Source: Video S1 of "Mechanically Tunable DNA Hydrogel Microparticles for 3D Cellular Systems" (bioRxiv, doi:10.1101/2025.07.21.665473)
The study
The authors build materials from self-assembling DNA for use in 3D cell culture. Two kinds of three-armed DNA nanostars (A and B, the "3-arm short" design) have sticky ends that do not match each other; a single-stranded DNA linker can bind both. Nanostars and linker are enclosed together in water droplets surrounded by surfactant-containing oil.

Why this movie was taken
It follows the DNA inside one droplet after encapsulation. There are no cells. It is a single-panel overlay of brightfield (grey, showing the droplet outline and surroundings) and confocal fluorescence (yellow, Cy3 excited at 561 nm). A small fraction (4 mol%) of one nanostar B strand carries Cy3, so yellow reports where labelled DNA is. The methods give 20 µM nanostars, 22 °C and one frame every 30 s; the printed clock runs from 0.0 to 115.5 min. The delay between encapsulation and 0.0 min is not stated. Scale bar 10 µm.

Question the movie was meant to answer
Does the distribution of the labelled DNA within the droplet change over about two hours, and if so how and when?

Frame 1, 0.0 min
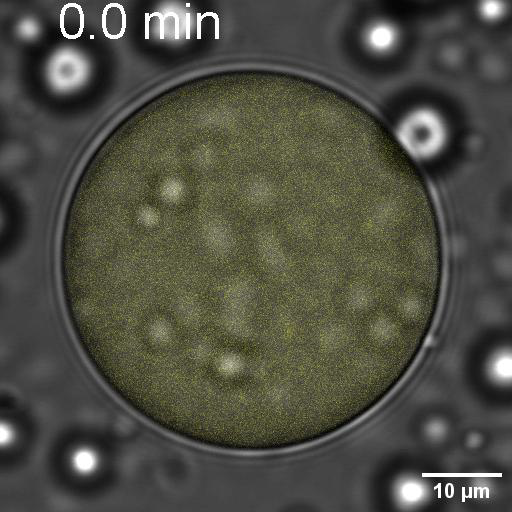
The droplet is a closed aqueous compartment, about 47 µm across, in which DNA nanostars and linker strands can bind each other but cannot escape into the oil. Each nanostar is a three-armed junction of paired strands. The sticky ends of A and B do not match, so an A–B bond needs a linker to bridge them by base pairing. Three arms per star allow bonds to branch into a network. In other nanostar systems, such networks condense into DNA-rich liquid or gel coexisting with a dilute phase when the bonds are strong enough, and reversible bonds let them rearrange. The movie asks whether this happens here, and how fast.

At 0.0 min the labelled B stars are still dispersed: Cy3 fills the droplet almost evenly up to its edge, with no distinct dense bodies or DNA-free regions. The fine grain is probably mostly detector noise, although faint mottling could hide small clusters. The soft bright spots resemble the brightfield spots in the oil and lack clear matching Cy3 enrichment, so they are probably out-of-focus oil-phase droplets rather than condensed DNA. An even signal does not show that the stars are unbound; small oligomers or a fine, droplet-spanning network would look similar.

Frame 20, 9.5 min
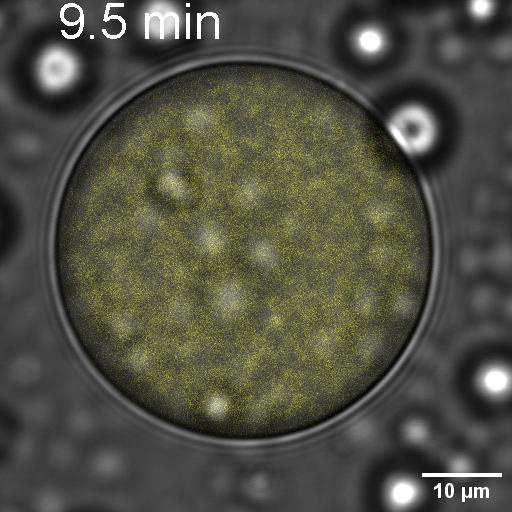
The nanostars are condensing into a DNA-rich network and a DNA-poor phase. Cy3, nearly even at the start, is slightly patchy by about 3–5 min and clearly mottled by 9.5 min, with brighter domains about 2 µm across that merge into one another around dimmer gaps. The pattern hardly repeats between the first frames but is largely retained by 8–9.5 min, so the patches are becoming lasting structure. Linker-bridged A–B bonds are probably now numerous enough to hold stars together. Patchiness arising throughout the droplet, rather than from a few growing round bodies, fits spinodal-like demixing or gelation with clustering, though one confocal plane cannot show whether the domains connect in 3D.

The DNA is also leaving the droplet edge: Cy3 there starts to fall at about 5 min, and by 8–9.5 min a dim rim roughly 2–3 µm wide separates most of the Cy3 from the oil interface. The droplet's diameter hardly changes, so swelling does not explain the gap, and bleaching would not selectively clear the edge. The network is probably beginning to contract, expelling solution and adhering little to the surfactant-coated interface.

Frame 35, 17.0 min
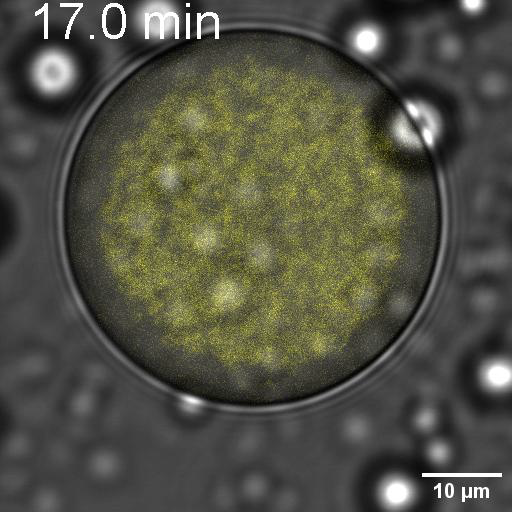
The DNA has become one cohesive network that is shrinking inward, strengthening the earlier reading of contraction. The mean width of the Cy3-rich body falls steadily from about 41.5 to 37.5–38 µm, roughly 0.5 µm per minute, while the droplet stays near 47 µm and the DNA-poor rim widens to roughly 4–5 µm on all sides. The bright strands and gaps inside converge by the same 9–10% as the outline, so the whole mesh contracts together and does not simply lose material at its edge. If depth shrinks similarly, the body has lost about a quarter of its volume since 9.5 min. Its Cy3 also brightens, as expected if the same stars are packed closer while solution is squeezed out (syneresis). Additional linker bonds and rearranging network strands probably drive this.

The near-concentric retreat shows that the patches are mechanically connected, and the persistent mottling and ragged edge point to a gel that relaxes slowly rather than a freely flowing liquid. Faint rim signal may be unbound stars or blur.

Between 16.5 and 17.0 min the droplet shifts about 3.6 µm, carrying the DNA body along with its internal pattern intact. Most soft bright spots stay put, confirming that they lie outside the droplet.

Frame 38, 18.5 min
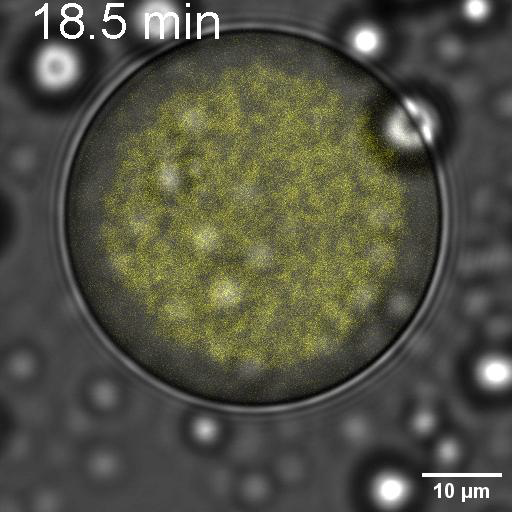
The DNA network keeps contracting through these 90 s, by a small but steady amount. Averaged around its ragged outline, the Cy3-rich body narrows from about 37.7 to 37.2 µm in a 47 µm droplet, roughly 0.35 µm per minute, and its internal strands draw together by a similar 1–2%. The DNA-poor rim remains close to 5 µm wide. This is somewhat slower than the earlier average of about 0.5 µm per minute, though 90 s is short for judging a rate.

The network's pattern is informative. Its bright strands and dim gaps remain recognizable throughout the body from frame to frame, whereas freely diffusing clusters would reshuffle and a low-viscosity liquid would smooth its boundary. This supports a connected, slowly relaxing gel, probably because many linker bridges must open and re-form before a strand can move. The gaps look slightly sharper at 18.5 min, perhaps from local strand coarsening, but the difference is close to frame-to-frame noise.

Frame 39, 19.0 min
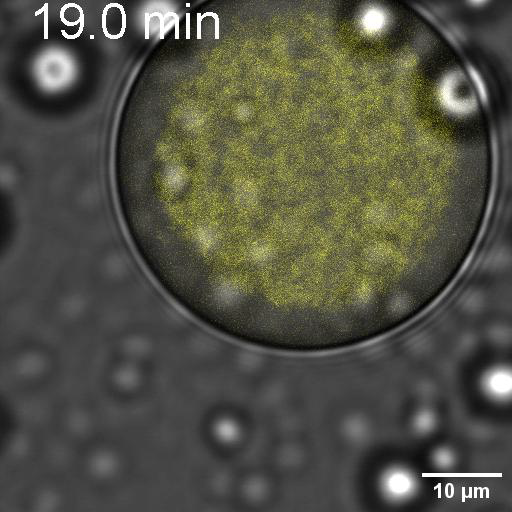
The DNA network rides along as a single body while the whole droplet moves about 9–10 µm through the oil in 30 s. Most of the soft bright spots hold their positions, so the droplet itself moved rather than the stage, perhaps by a flow or a nudge in the oil; this is not a DNA-driven event. The Cy3-rich body stays about 37 µm across and keeps its place in the droplet to within about 0.2 µm, with a DNA-poor rim near 5 µm wide where its margin is in view. The expected narrowing over one frame, about 0.2 µm, is too small to judge from this step alone.

The body neither lags toward the trailing side nor stretches, and its internal strands and gaps keep nearly the same arrangement, turned by no more than a few degrees. Linker bonds therefore did not visibly remodel, and the droplet slid without noticeably rolling its contents into a new optical section. This survival of the pattern fits a cohesive gel, although the surrounding solution is carried along too and would shield it from much of the force.

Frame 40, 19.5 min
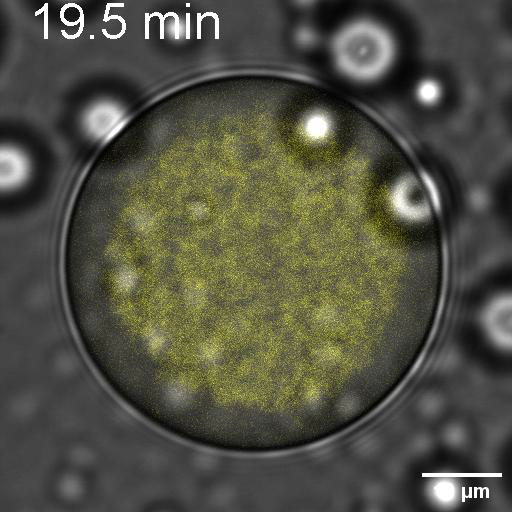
The DNA network shows no clear change in these 30 s. The droplet, the spots over it and those in the surrounding oil all shift together by about 14–15 µm, so the field of view was probably re-centred; unlike the previous step, this is not mainly droplet motion through the oil.

With the upper margin back in view, the DNA-poor rim can be seen to surround the Cy3-rich body, about 4–5 µm wide where its edge is clear. The body is still about 37 µm across in a 47 µm droplet. The gel therefore appears nearly centred, without an obvious attachment to the oil interface in this plane. At the recent contraction rate it would narrow by only about 0.2 µm per frame, too little to judge from a single pair of frames.

The outline, strands and gaps keep their arrangement, as expected of linker-bridged strands relaxing slowly. The dark patches near the two brightest spots are brightfield shadows, not evidence of holes in the network.

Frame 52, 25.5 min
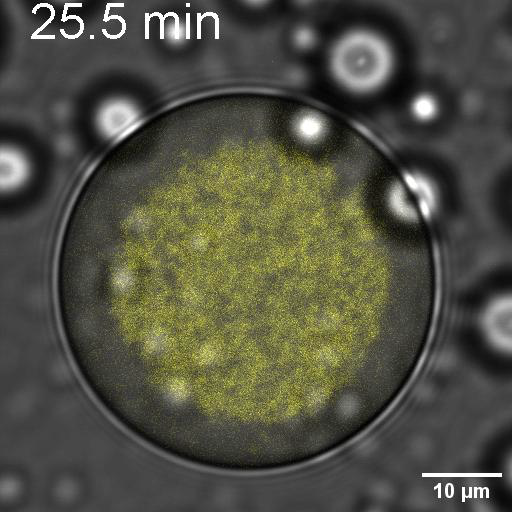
The DNA network is still contracting, at nearly the same pace as in the last few minutes. Over these 6 min the Cy3-rich body narrows from about 37 to 34.5 µm while the droplet stays near 47 µm, and the DNA-poor rim widens to about 6–7 µm. That is 0.35–0.4 µm per minute, about three quarters of the average before 17 min, so slowing is modest so far. If depth shrinks similarly, the body has lost nearly another fifth of its volume. As strands pack and gain linker bonds they probably stiffen, and solution drains less easily from a denser mesh.

The retreat is not perfectly even: by 24.5–25.5 min a DNA-poor notch a few micrometres wide indents the upper-right margin. It lies partly between two brightfield shadows but shows grey background like the rim, so local recession probably contributes. A low-viscosity liquid would round this off quickly, so its persistence supports a slowly relaxing gel. The droplet drifts about 2 µm, yet the body stays nearly centred, with no visible anchoring to the oil interface.

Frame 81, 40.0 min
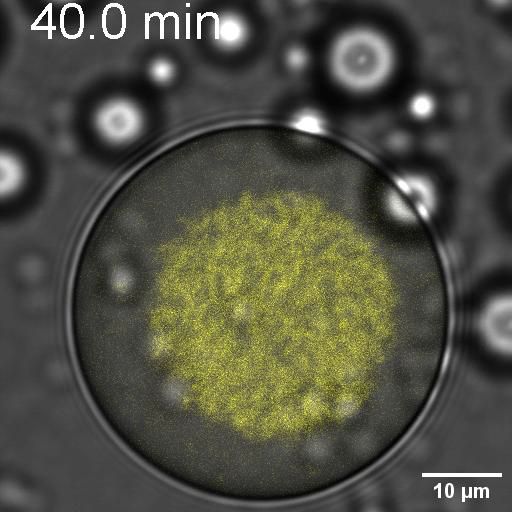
The DNA network keeps squeezing out solution: from 25.5 to 40.0 min the Cy3-rich body narrows from about 34.5 to 30.5 µm while the droplet stays near 47 µm. Shrinkage is gradual, averaging about 0.3 µm per minute, somewhat slower than before. If depth follows, the body has lost roughly another 30% of its volume. Its Cy3 brightens by about a fifth, but bright strands and dim gaps do not become more distinct relative to that rising average. The mesh therefore seems to be closing up as a whole, probably through new or exchanged linker bonds.

The notch in the upper-right margin stays open until about 33 min, even though the droplet shifts about 3 µm through the oil between 25.5 and 28 min. It then becomes shallow by 34–35 min and is no longer distinct by about 36 min. A defect that lasts some ten minutes and then heals fits strands that rearrange slowly, and argues against a low-viscosity liquid. Small steps along the upper-left margin also remain recognizable for several minutes.

At 32.5 min the droplet lurches while its image is being scanned, so the sheared outline in that frame is not a break in the gel. The body sits about 1.5 µm off centre, leaving a rim of about 7–10 µm, so it appears unattached in this plane.

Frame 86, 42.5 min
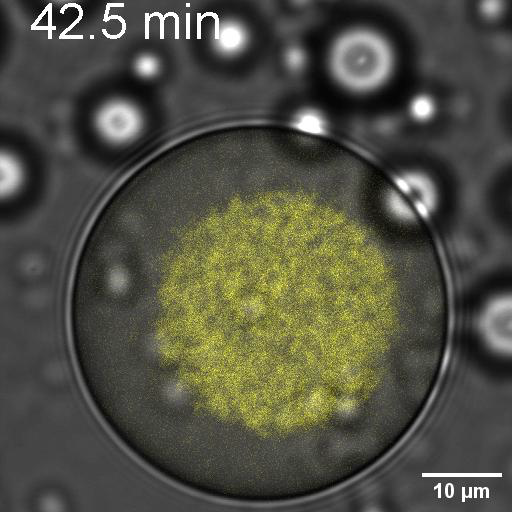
The DNA network is still contracting slowly, but 2.5 min is barely long enough to resolve it. The Cy3-rich body narrows by perhaps 0.5–0.8 µm, to about 30–31 µm, in an unchanged 47 µm droplet. This is close to what the earlier rate predicts and not much larger than the uncertainty of its ragged edge, so it gives no sign of arrest.

Most of the apparent retreat is on the left, where the DNA-poor rim reaches about 10 µm while the opposite side stays near 6–7 µm. The unattached body is probably drifting slightly as it shrinks.

A small tooth on the top margin and the dark gap beside it shift left together by about 1–1.5 µm, while the upper-left step moves slightly downward. This suggests a turn of a few degrees within a nearly stationary droplet, although a changed optical section could contribute. Their preserved arrangement fits a cohesive, slowly relaxing gel whose linker-bridged strands move as a unit.

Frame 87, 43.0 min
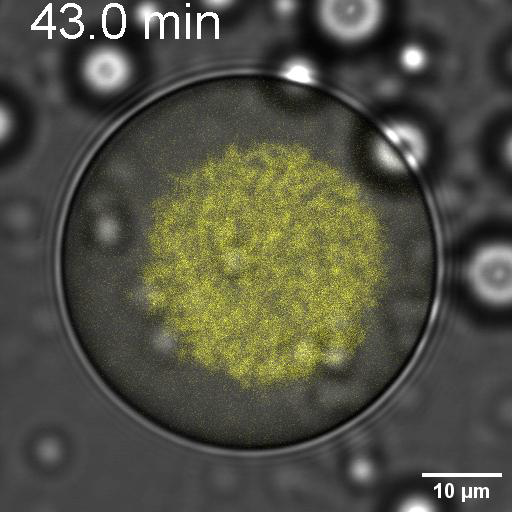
The DNA network shows no measurable contraction over these 30 s. The droplet, the spots over it and those in the surrounding oil all shift together by about 6.5 µm, so the field was probably re-centred and nothing moved the droplet through the oil. Relative to the droplet, the margins of the Cy3-rich body stay where they were: it is still about 30–31 µm across, off centre, with a DNA-poor rim near 10 µm on the left and 6–7 µm on the right. At about 0.3 µm per minute, only 0.15 µm of narrowing is expected, too little to see against the ragged edge, so this says nothing about arrest.

The mottling and overall outline persist, as expected of a slowly relaxing, linker-bridged gel. The tooth on the top margin sits perhaps 0.5–1 µm to the right of its expected place, opposite to its earlier displacement. If real, this suggests small wobbling of an unattached body or a slightly different optical section, so the turn I proposed at 42.5 min was probably not a sustained rotation.

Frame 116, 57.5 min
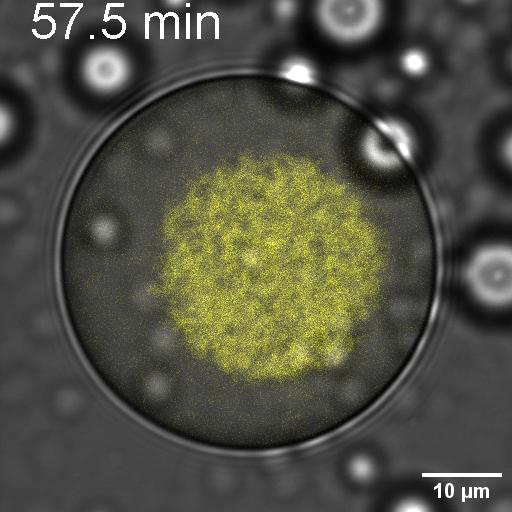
The DNA network is still contracting, but more slowly. The Cy3-rich body narrows steadily, without a sudden collapse, from about 30 to 27.5–28 µm in an unchanged 47 µm droplet. That is roughly 0.15 µm per minute, a little over half the previous rate, and about 20% of the volume if depth follows. As the strands pack closer, linker bonds have fewer ways to rearrange and solution drains through a tighter mesh, so stiffening probably slows contraction before any full arrest.

The dim gaps, about a micrometre wide, persist, and much of their arrangement stays recognizable for ten minutes or more as the mesh shrinks. The network remains porous and its strands hold their neighbours, rather than merging into a smooth liquid drop. Faint Cy3 specks show in most frames in the surrounding solution, probably small DNA clusters outside the network.

Retreat is uneven: the left rim widens to about 12–13 µm while the right stays near 7 µm. The unattached body is probably drifting or settling along the curved droplet floor, although contact above or below this plane could also hold one side. Settling could also change the cross-section, adding uncertainty to the volume estimate.

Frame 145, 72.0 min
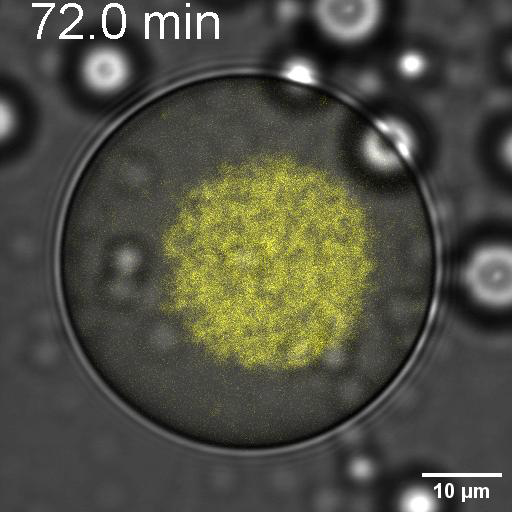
The DNA network is still compacting, slightly more slowly than before. The Cy3-rich body narrows from about 27.5–28 to 26 µm in an unchanged 47 µm droplet, roughly 0.12 µm per minute, about three quarters of the previous rate. If depth follows, that is nearly a fifth of its volume, so the network is not yet at mechanical balance. Progressive slowing without a sudden stop fits linker-bridged strands becoming more crowded and resisting further collapse, while slower drainage through the denser mesh would look similar.

The coarse bright strands and micrometre-wide gaps persist, and the margin stays ragged, so the body remains a porous gel and has not fused into a smooth drop.

The body wobbles by up to about 1 µm as it shrinks, as a loose body might. Left and right margins both retreat by about 1 µm, leaving rims near 13–13.5 µm on the left and 8 µm on the right. The rightward drift I inferred at 57.5 min therefore did not continue, and a fixed contact holding the right side now looks less likely.

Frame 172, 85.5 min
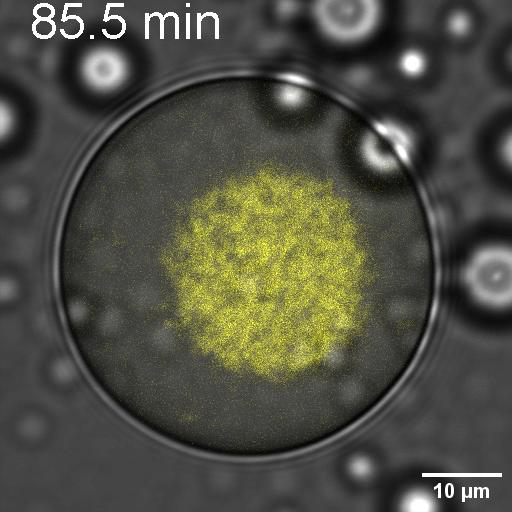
The DNA network continues its slow compaction, with no clear further slowing. The Cy3-rich body narrows from about 26 to 24.5 µm by 85.0 min in a 47 µm droplet, roughly 0.1 µm per minute, close to the rate of the previous quarter hour. The strands and gaps inside draw together by the same 4–5%, so the whole mesh is still tightening. If depth follows, it has lost about another 15% of its volume. Dense linker bridging probably resists collapse, but solution is still leaving.

At 85.5 min the body reads about 1 µm taller. The droplet itself also reads about 0.5 µm taller in that one frame, so it was probably beginning to move while the image was scanned; the gel has not re-swollen.

The bright strands and dim gaps a micrometre or so wide persist, and the outline has not smoothed, as expected of a porous, slowly relaxing gel. DNA-poor solution still surrounds the body, about 13–14 µm wide on the left and 9 µm on the right, so it has no visible attachment in this plane.

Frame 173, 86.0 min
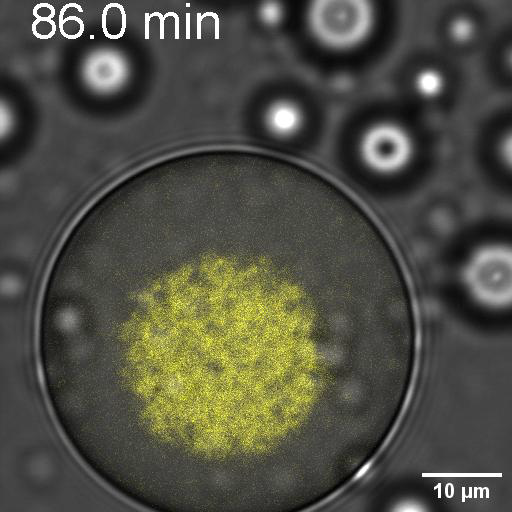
The DNA network probably rolls with the droplet's contents, without visibly contracting. The droplet moves about 9–10 µm through the oil while many oil-phase spots barely move, so flow or a nudge, as at 19.0 min, is likelier than a DNA-driven event. Unlike then, the Cy3-rich outline moves about 3–4 µm leftward and downward relative to the droplet: the left rim narrows from about 14 to 11 µm and the right widens from 9 to about 12 µm.

The gel did not slide that far in this plane. Across a band through the middle of the body, strands and gaps keep almost the same positions relative to the droplet, within about 0.5 µm, while new network enters the section on the left and some leaves it on the right. The pattern is lost away from that band. A tilt about a roughly horizontal axis along the band would do this if the body's centre lies above or below the focal plane. The step therefore shows neither attachment to the interface nor freedom from it, and the section may not cut the body at its widest.

The body stays compact, about 24.5 µm across, without visible tearing or smearing, which fits a cohesive network. The gaps that look different are parts of the network newly brought into view, rather than linker bonds remodelled in 30 s.

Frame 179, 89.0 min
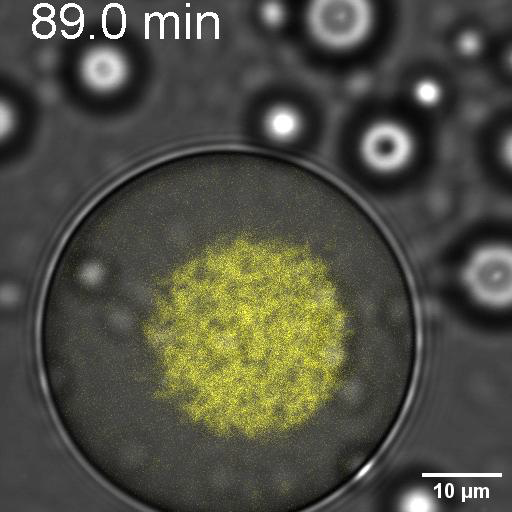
The DNA network tilts back to its earlier orientation inside an almost stationary droplet, without measurable compaction. The Cy3-rich outline moves about 3 µm right and 2–2.5 µm up. Its rightward movement is about half complete by 87.5 min, and both components continue gradually to 89.0 min. The rims return to about 13 µm on the left and 9 µm on the right, reversing the displacement at 86.0 min.

The internal pattern shows what kind of movement this is. Strands near the middle hardly move across the droplet, by about 0.5 µm in total, while the outline travels several times farther. By 89.0 min the section again shows nearly the same arrangement of strands and gaps as at 85.0 min. The gel has therefore probably rolled back about a horizontal axis to its old resting orientation. A dense body lying off centre would tend to do this under gravity, like a weighted ball, though internal flow is also possible.

That the same pattern returns after a large disturbance supports a connected, slowly relaxing gel. The body stays about 24–24.5 µm across, and its earlier contraction rate predicts only about 0.3 µm of narrowing, so this neither confirms nor excludes arrest.

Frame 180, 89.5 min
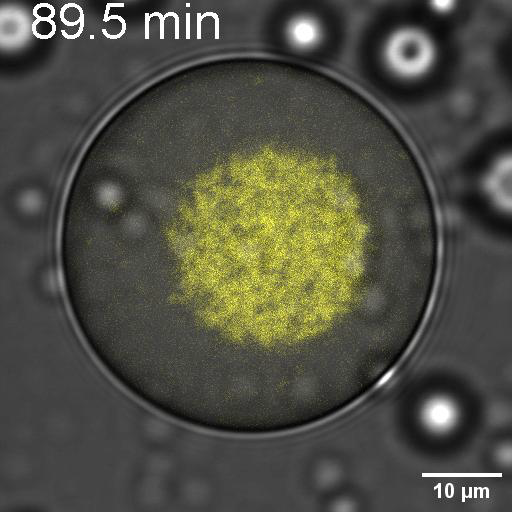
The DNA network neither contracts nor moves measurably within its droplet over these 30 s. The droplet and nearby oil-phase spots shift together by about 12 µm, so the field was probably re-centred. Relative to the droplet, the Cy3-rich body moves less than about 0.5 µm, so the upward drift has paused or become too slow to resolve. It remains about 25 µm across, surrounded in this plane by DNA-poor solution about 13 µm wide on the left, 9 µm on the right and 10–11 µm above and below.

Several gaps near the centre, a bright strand beside them and a tooth on the lower-left margin keep nearly the same arrangement. Independently drifting clusters would scramble that pattern, so its survival supports linker-bridged strands held in a connected, slowly relaxing gel.

Faint Cy3 specks below the body are probably small DNA clusters outside the main network, though noise or out-of-focus material could contribute.

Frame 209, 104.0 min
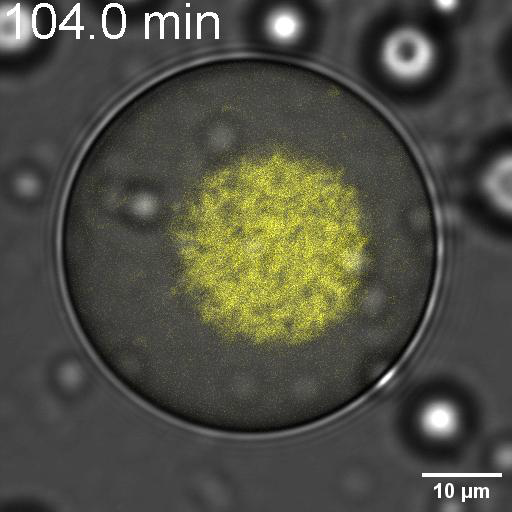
The DNA network is still compacting, now very slowly. Over 14.5 min the Cy3-rich body narrows by about 1 µm, to roughly 23–24 µm in both width and height, in an unchanged 47 µm droplet. That is about 0.07 µm per minute, around two thirds of the rate before 85 min, and the internal strands draw together as well, so the change is more than edge noise. If depth follows, the body has lost roughly another tenth or slightly more of its volume. Crowded, linker-bridged strands probably now resist collapse almost as strongly as bonding drives it.

The earlier drift has essentially stopped: the body stays right of centre, wobbling by no more than about 1 µm, with rims near 15 µm on the left and 9 µm on the right. Its gaps and ragged margin persist, and much of its internal pattern stays recognizable for ten minutes, as a porous, slowly relaxing gel would allow.

Faint Cy3 specks appear at different places in the DNA-poor solution, including near the upper-left edge at 92 min and the upper-right edge at 104 min, and are more numerous than before 60 min. Small unincorporated DNA clusters probably drift through the optical section, so separation may be incomplete.

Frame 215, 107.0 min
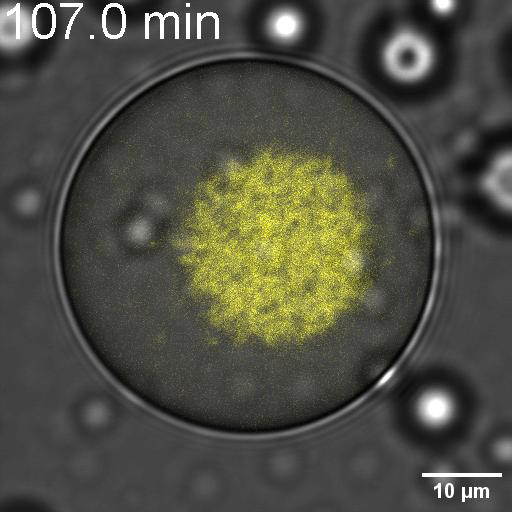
The DNA network holds its compact state, with no measurable compaction over these 3 min. The Cy3-rich body stays about 23–24 µm in both width and height in a 47 µm droplet, and the recent rate predicts only about 0.2 µm of narrowing, so this cannot separate arrest from very slow creep. Its position shifts by no more than about 1 µm toward the right, within its earlier wobble. The ragged margin and micrometre-wide gaps persist, as expected if crowded linker bridges now make rearrangement slow.

Outside the body, faint Cy3 specks come and go within single frames: several lie just below it at 105.0 min, and others are to its right and lower left at 107.0 min. Their changing places strengthen the idea of small DNA clusters diffusing through the optical section. Whether they never joined the network, broke off it or will be captured by it cannot be told, because none can be followed between frames.

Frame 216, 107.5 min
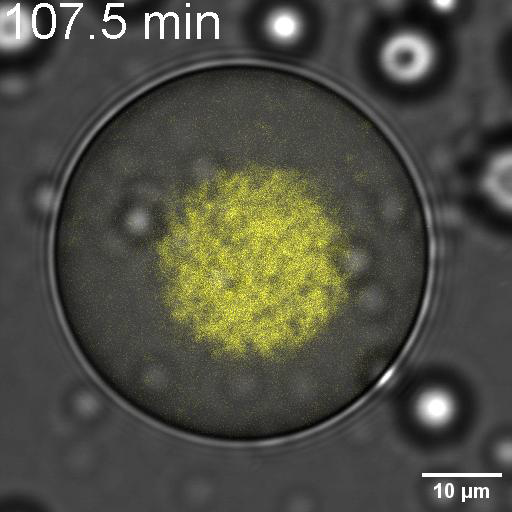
The DNA network probably tilts with the droplet's contents, without clear contraction. The droplet moves only about 1 µm while the large oil-phase spots hold still, so this is not re-centring. Relative to the droplet, the Cy3-rich outline shifts about 2 µm left and 1 µm down. The left rim narrows from about 15.5 to 13.5 µm and the right widens from about 9 to 11 µm, leaving the outline closer to the droplet's centre. This resembles the event at 86.0 min but is smaller.

As then, strands and gaps across the middle and lower part of the body keep their positions relative to the droplet to within about 0.3 µm, although the outline around them moves several times farther. The pattern is lost mainly toward the upper right. The body therefore did not slide sideways through the solution; a small roll, with its centre above or below the focal plane, better explains why one flank enters the section and the other leaves it.

The surviving pattern, ragged margin and lack of tearing fit a cohesive gel, and show that linker bonds did not visibly remodel in 30 s. Whether the gel touches the interface out of plane cannot be told. Its slightly smaller section, by about 0.6 µm, is probably a different cut through the body.

